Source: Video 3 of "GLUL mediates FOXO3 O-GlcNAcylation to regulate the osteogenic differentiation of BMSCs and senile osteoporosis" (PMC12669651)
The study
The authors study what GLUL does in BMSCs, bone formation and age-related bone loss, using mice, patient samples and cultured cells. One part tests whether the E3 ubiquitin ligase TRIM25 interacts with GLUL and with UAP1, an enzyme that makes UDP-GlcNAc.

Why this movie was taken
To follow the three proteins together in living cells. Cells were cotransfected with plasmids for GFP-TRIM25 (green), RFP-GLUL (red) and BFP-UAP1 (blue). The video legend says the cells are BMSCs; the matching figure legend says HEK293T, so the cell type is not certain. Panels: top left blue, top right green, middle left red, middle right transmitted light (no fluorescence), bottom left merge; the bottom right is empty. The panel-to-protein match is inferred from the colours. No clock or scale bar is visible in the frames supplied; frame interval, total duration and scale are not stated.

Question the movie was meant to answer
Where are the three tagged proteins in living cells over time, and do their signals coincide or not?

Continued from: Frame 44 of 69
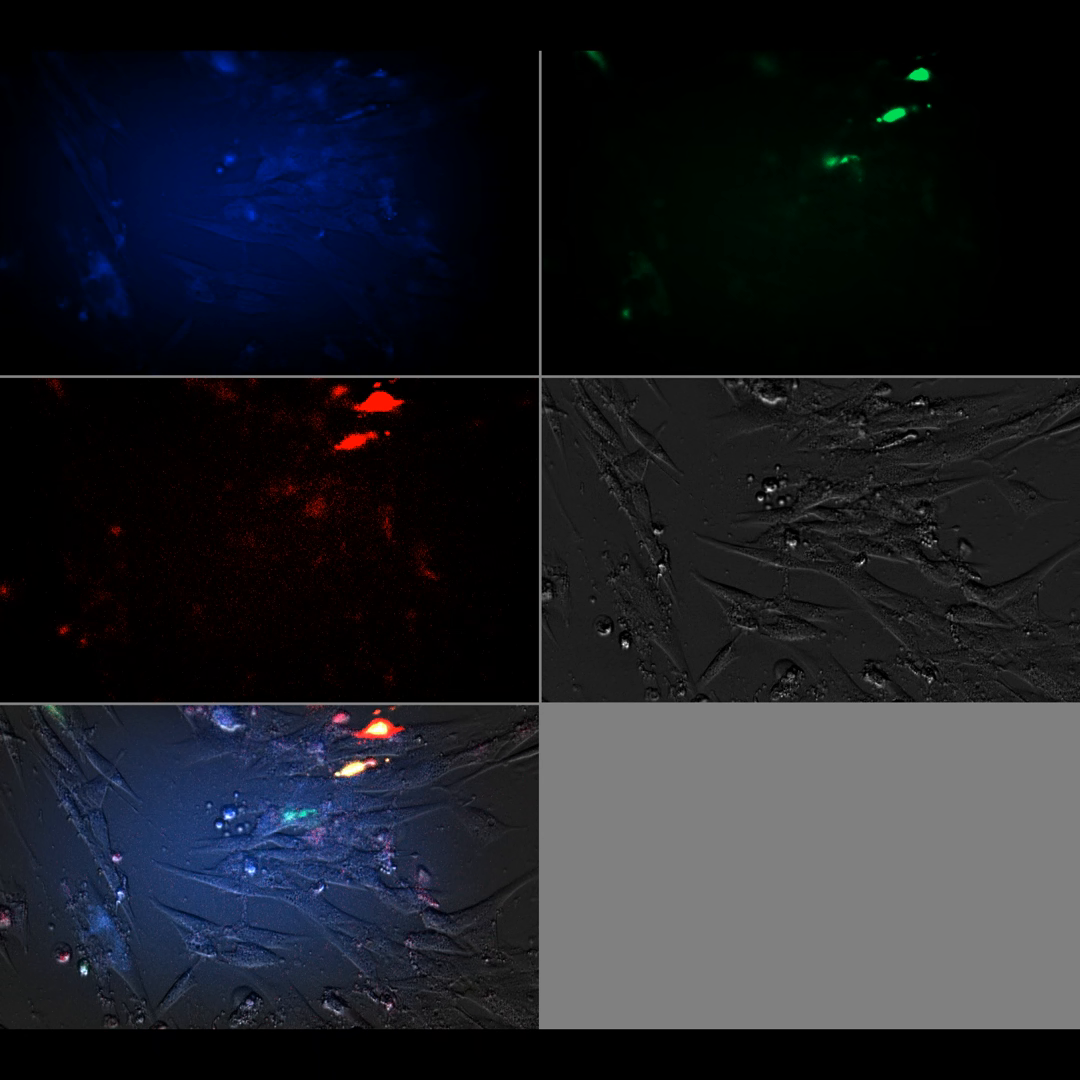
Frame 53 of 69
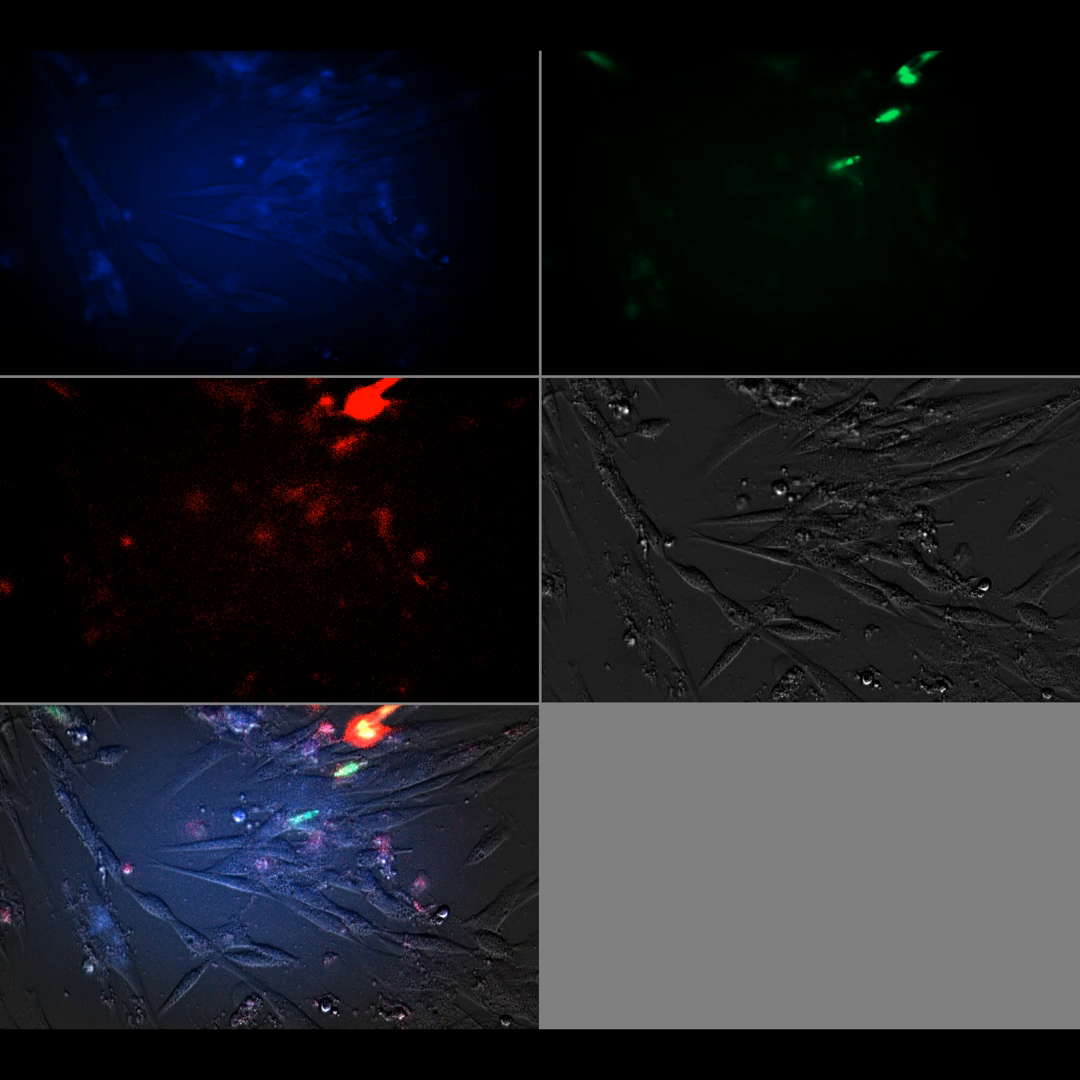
The second central cell loses GLUL much faster than TRIM25, reversing the GLUL gain noted earlier. Midway through the interval its partly saturated GLUL signal halves within two frames and then stays low, while TRIM25 drops only about a tenth. The cell's refractile beads flatten at the same time, so a sudden shape or membrane change accompanies the loss. Thinning alone should have lowered TRIM25 as much, and weaker GLUL patches elsewhere persist or rise, so a channel-wide change is unlikely. TRIM25-driven degradation is possible but unproven; leakage from a damaged cell fits the abrupt timing.

A second cell carrying both TRIM25 and GLUL crawls into view and makes contact with the edge cell. Its own elongated TRIM25 outline, with a dark nuclear oval, shows it is not merely a process of the edge cell. The merged GLUL signal swells on contact, so this is not clean evidence of GLUL building up in the edge cell, though neither cell clears it.

The nearer central cell draws its TRIM25 into one streak, weakening the case for division. The blebbed cell's fragments disperse, leaving few spheres with UAP1-channel signal, as expected after apoptosis. Neighbouring spindle cells keep elongating and crawling. Neither TRIM25-rich central cell shows clearly matching UAP1, but the collapsed curved cell still holds all three signals and the paired-body cell keeps UAP1 with weaker TRIM25.

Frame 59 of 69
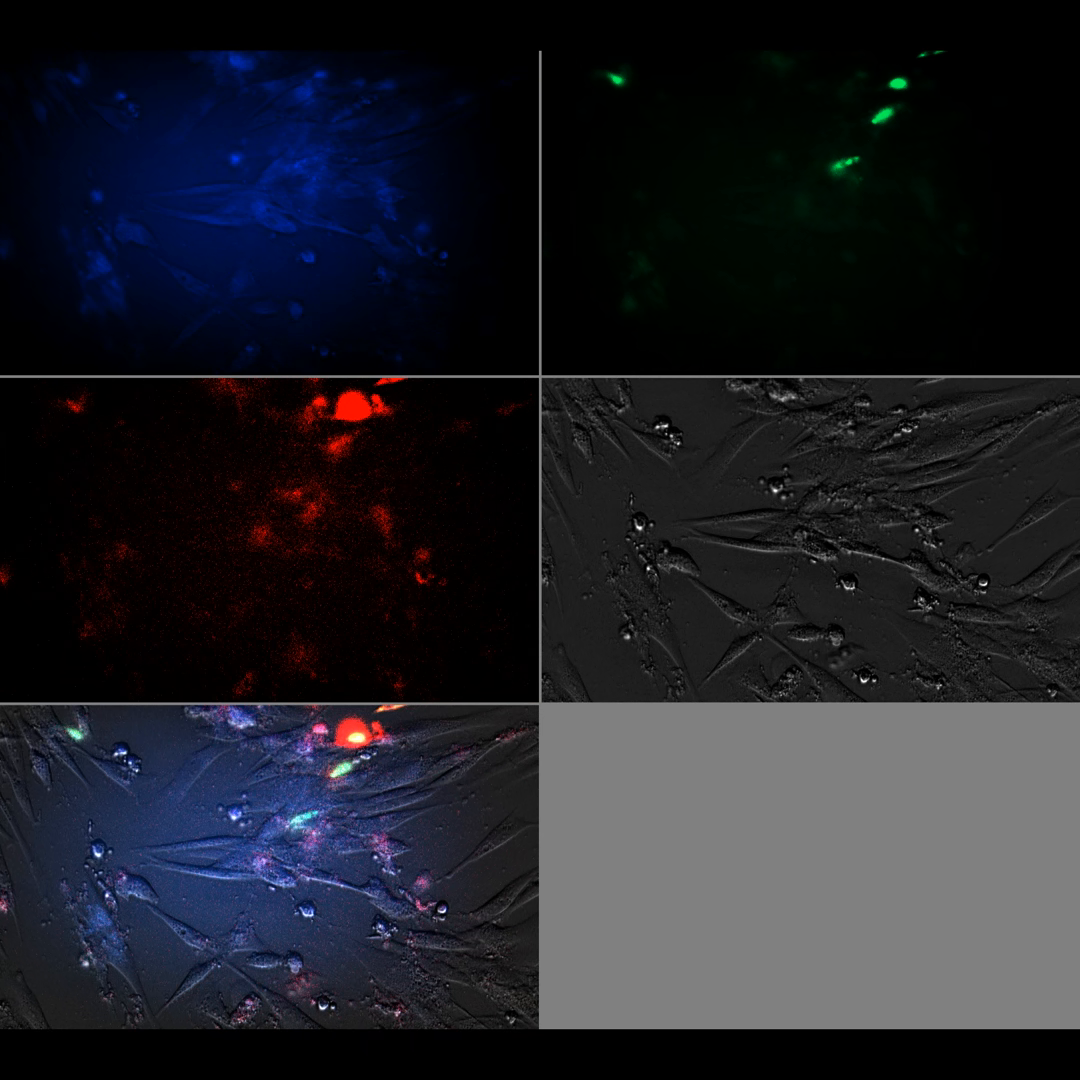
The contact between the two GLUL-rich cells ends. The second cell pulls away from the edge cell late in the interval and slides back toward the field edge, still carrying TRIM25 and GLUL, which confirms that the earlier thick process was a neighbour. The edge cell compacts: TRIM25 gathers into a smooth oval about the size of the small refractile body seen in transmitted light. GLUL makes a broader saturated dome with small lateral lobes, possibly blebs or retraction remnants. Because that dome extends well past the refractile body, saturation and out-of-focus light probably enlarge it, so it does not show that GLUL occupies space TRIM25 avoids.

The spindle cell at the opposite edge shortens and comes further into view as its TRIM25 brightens gradually, with faint GLUL overlapping, so concentration, entry and late expression could all contribute.

A long, apparently unlabelled cell suddenly collapses into refractile round bodies with UAP1-channel signal, supporting the warning that rounding alone can mimic UAP1. The collapsed curved cell differs in carrying TRIM25 and GLUL signal as well.

The second central cell keeps bright TRIM25 with low GLUL, so its earlier GLUL loss barely recovers and does not complete.

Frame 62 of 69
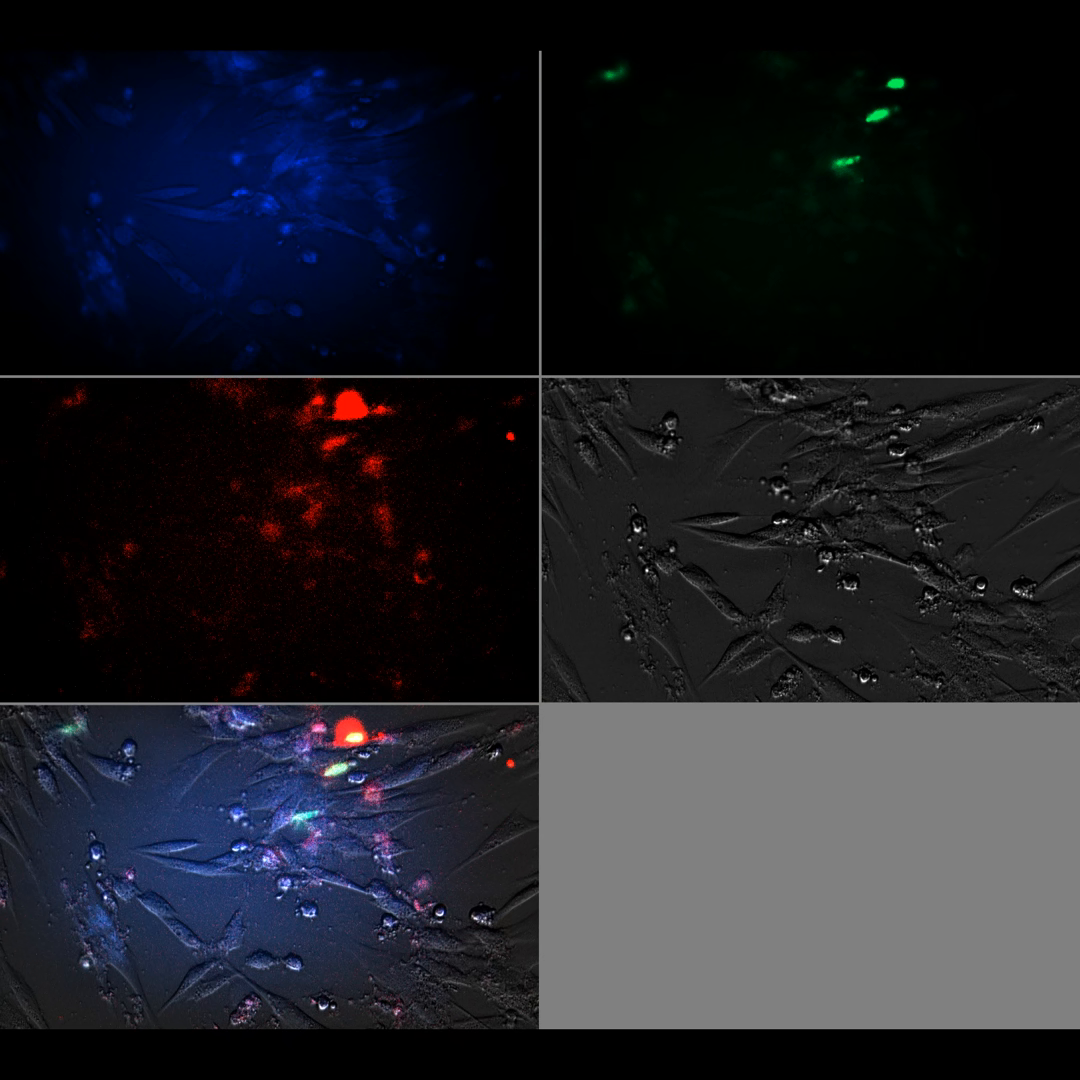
Contraction keeps spreading through cells that lack evident TRIM25. One of the paired central spindles stays stretched until late in the interval, then pulls away from the central group, still linked by a taut thread to a compact body that has rounded there with concentrated UAP1-channel signal. Lower down, another spindle rounds at one end and narrows into two bodies joined by a thin bridge. That could be division or contraction pulling one cell away from another, and without a chromosome marker it stays open. As before, brighter UAP1-channel signal in rounded cells fits thicker or autofluorescent cytoplasm at least as well as new UAP1.

The spindle cell at the opposite edge loses TRIM25 brightness progressively and its signal becomes diffuse, partly reversing its earlier rise. Re-spreading, defocus or protein loss could explain this. In the second central cell, residual GLUL tightens into a streak over TRIM25, so GLUL partly regains intensity there, probably by compaction. The edge cell keeps its TRIM25 oval within saturated GLUL, and its former contact partner leaves view.

A small, intense GLUL-channel spot appears and persists without matching TRIM25, possibly a cell fragment. Other patches appear briefly, suggesting drifting debris; a late grainy patch near the central group cannot yet be called new expression.

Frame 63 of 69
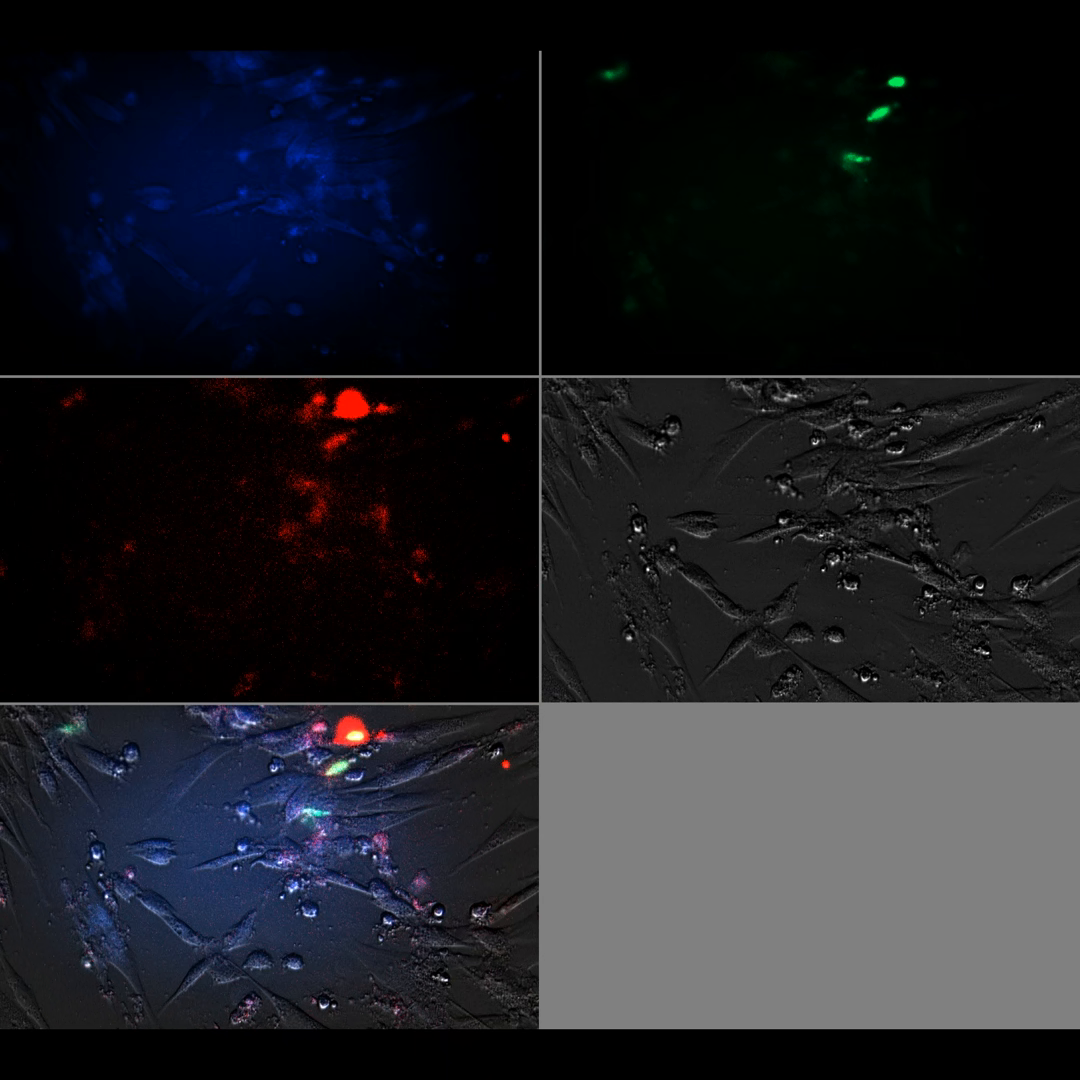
Contraction reaches both paired spindle cells, which lack clear TRIM25 or GLUL. The isolated one becomes shorter, and a second body of similar length now lies beside it, where its neighbour's tip had been. The neighbour meanwhile has drawn back toward the central group. Two cells, or one cell and a piece torn from its neighbour, are therefore present there before any rounding. Losing front adhesion while actomyosin keeps pulling would probably produce this, and it need not mean death: a round cell on the far side now extends a pointed process. The two lower bodies have lost their bridge and stand apart.

UAP1, TRIM25 and GLUL signals and their backgrounds all dim together in this single step, so the weaker GLUL in the second central cell cannot be read as protein loss or as the end of its earlier recovery. One diffuse GLUL-channel patch beside an elongated cell does vanish outright, as passing debris would. The edge cell stays saturated with GLUL around its TRIM25 oval, and the collapsed curved cell keeps its three-channel signal at the reduced brightness. The nearer central cell's TRIM25 streak shifts and becomes uneven, probably as that cell moves.

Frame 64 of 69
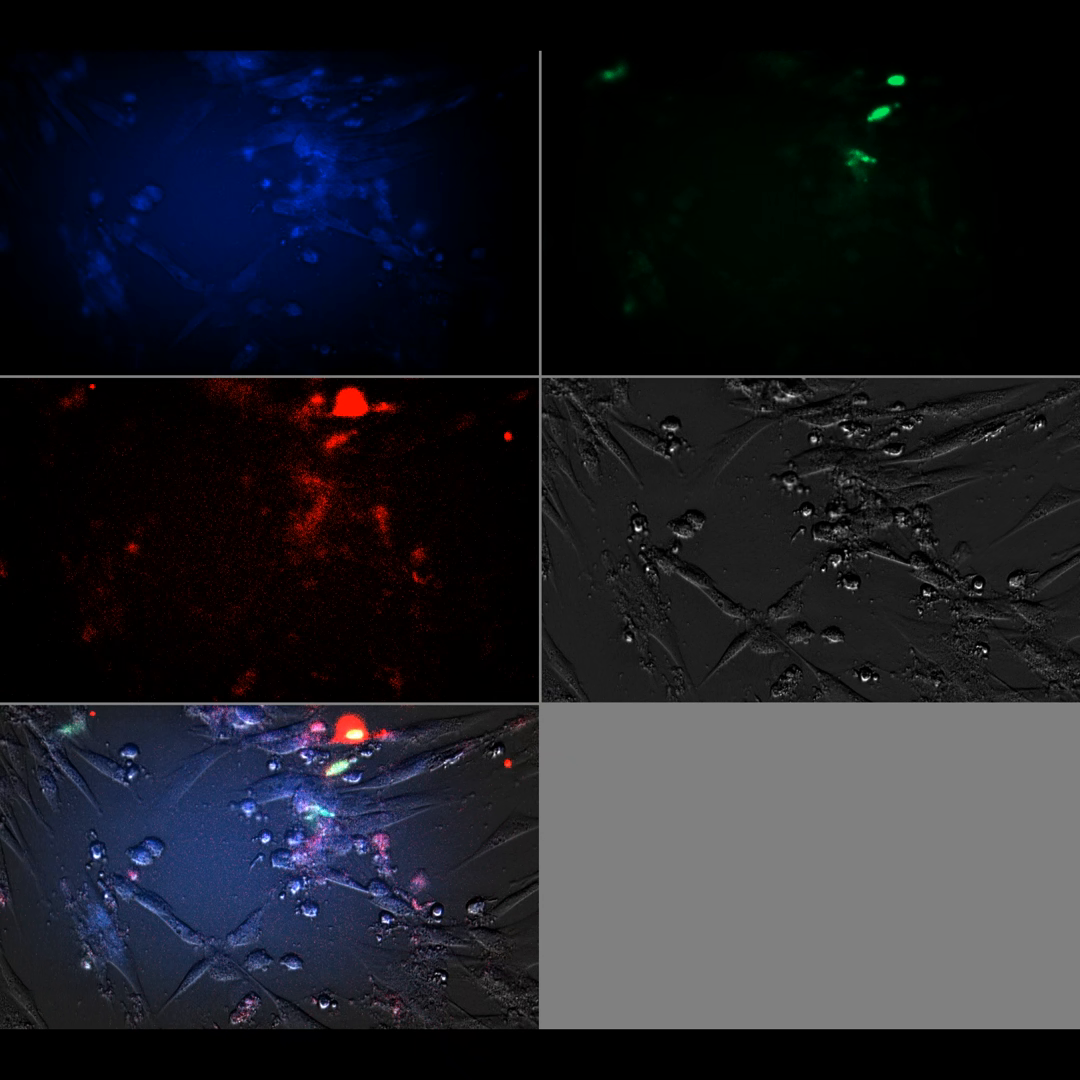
The paired spindle cells complete the contraction they had begun. The isolated cell and the body already lying beside it round up together and touch. Since two bodies were there before either rounded, this fits two cells, or a cell and a torn fragment, contracting side by side better than one cell dividing. The neighbour pulls its remaining tip fully into a compact body against the central group, leaving a small sliver where the tip lay, probably a retraction remnant still stuck to the substrate. The compacted bodies brighten in the UAP1 channel with little TRIM25 signal, as unlabelled cells did before.

Signals and backgrounds recover together in all three channels, and GLUL in the second central cell returns with them, which confirms that the preceding dip was not protein loss. GLUL-channel haze broadens over the central group as the cells there pile up, but that channel's background has also been rising, so part of this need not be GLUL. The nearer central cell's TRIM25 streak becomes branched and patchy, with GLUL haze around it rather than matching it. The edge cell keeps its TRIM25 oval inside saturated GLUL, and the collapsed curved cell keeps all three signals. A new small GLUL-channel spot near the opposite-edge TRIM25 cell may be drifting debris.

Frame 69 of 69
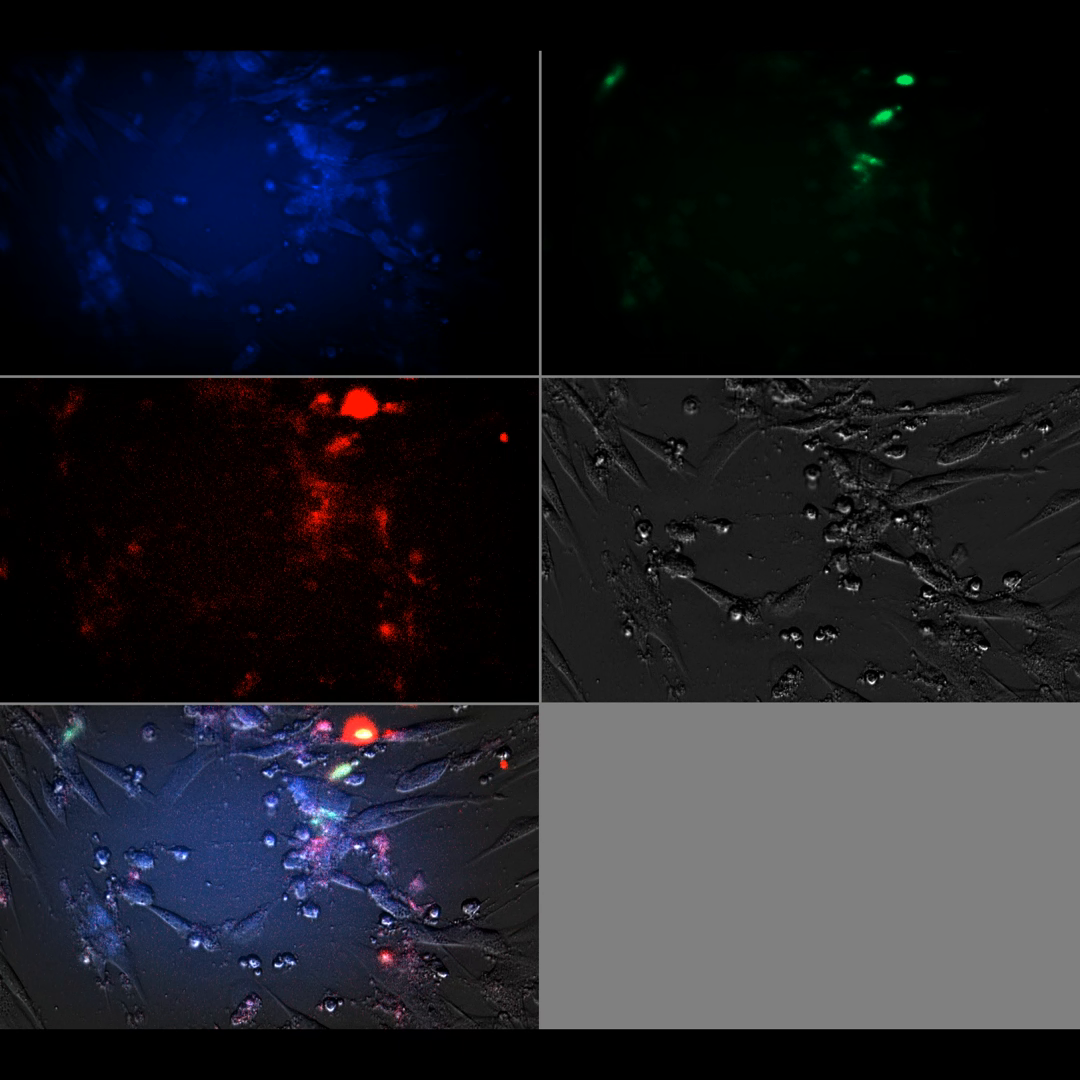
Contraction gives way to fragmentation in places. The two touching bodies move apart, one becoming irregular and the other rounding, then flattening with a thin process, as two separate contracted cells could. Lower down, two compact bodies break at the very end into several small, bright, unequal spheres each, which fits apoptotic fragmentation better than two simultaneous divisions. The crossing cells beside them pull in, leaving rounded bodies joined by thin processes. The central group compacts and its GLUL-channel haze tightens around the patchy TRIM25 streak.

The opposite-edge cell re-elongates and its TRIM25 recovers slightly, well short of its earlier peak, so shape or focus may explain part of its dimming but loss is not excluded. Its neighbouring GLUL-channel spot vanishes quickly, supporting debris. Another patch near a refractile body lower down appears only at the end, too late to call expression.

The edge cell keeps its TRIM25 oval inside saturated GLUL, and the second central cell retains both without convincing UAP1. All three signals still coincide in the collapsed curved cell and, weakly, in the paired-body cell from the start of the movie. The movie therefore ends with lasting but uneven coincidence: TRIM25 with GLUL in several cells, and all three in two fading or collapsed cells. It cannot show binding.

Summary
A few cells in an adherent layer express tagged TRIM25, GLUL and UAP1 in unequal amounts. In other work, GLUL makes glutamine, UAP1 makes UDP-GlcNAc, and TRIM25 attaches both degradative and non-degradative ubiquitin chains (PMC9481182). At frame 1 a spread cell, seen as paired bodies around its nucleus, and a curved edge cell carry all three, with weak GLUL. By frame 17 their UAP1 and TRIM25 fade, TRIM25 faster in the paired bodies, while a nearby cell with little UAP1 keeps its TRIM25 brightness over the first eight frames. Another edge cell fills with GLUL by frame 8 and keeps it to frame 69, and two central cells gain TRIM25 by frame 17.

From frame 26, cells contract and round. The curved cell collapses at frame 26 into a refractile mass in which all three signals stay together to frame 69. The GLUL-rich edge cell rounds at frame 35 and only partly re-spreads. One cell divides around frames 28–35; others fragment, probably by apoptosis (frames 36–44 and 69). Around frames 48–50 the second central cell loses about half its GLUL signal but keeps most of its TRIM25. The layer ends in clusters around a cell-poor space. No clock is shown, so real rates are unknown.

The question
The movie answers this partly. TRIM25 and GLUL occupy the same cells repeatedly, most clearly in the edge cell (frames 1–69) and the second central cell (frames 26–69). UAP1 closely matches TRIM25 in the paired-body and curved cells, with weak GLUL in the same regions. That three-way coincidence lasts to frame 69, but the paired-body cell fades and the curved cell collapses. UAP1 has no convincing match in the GLUL-rich cells, where compact, apparently unlabelled cells show that rounding alone brightens its channel; cultured mesenchymal stem cells have natural NAD(P)H fluorescence at such wavelengths (PMC11505937). The curved mass exceeds those unlabelled cells in TRIM25 and GLUL signal too. GLUL saturates in the edge cell, so its apparent wider spread is not a reliable mismatch. Shared regions at this resolution cannot show binding, ubiquitination or regulation.

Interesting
1. The two cells that clearly carry UAP1 lose UAP1 and TRIM25 signal early (frames 1–17), while a TRIM25-rich cell with little UAP1 stays bright over frames 1–8. Damage, protein turnover or thinning could cause this; confidence in the difference is moderate because only three cells are compared. Single- and double-transfected controls, a proteasome inhibitor and a viability dye would test it.

2. The second central cell loses GLUL selectively around frames 48–50, as its refractile texture also falls, while the edge cell keeps both proteins. TRIM25-dependent turnover is possible, but leakage from a damaged cell fits the abruptness; confidence in the drop is fairly high, in its cause low. Catalytically inactive TRIM25, proteasome inhibition and a viability dye would separate these.

3. Contraction, rounding and fragmentation spread through apparently unlabelled cells, opening a space in the layer (frames 26–69). Phototoxicity is a plausible cause, since blue excitation light produces peroxide and slows motile cells elsewhere (PMC8718804); transfection stress or loss of adhesion are others. Confidence in the change is high, in its cause low. Unexposed fields, untransfected controls, and caspase and chromosome reporters would help.

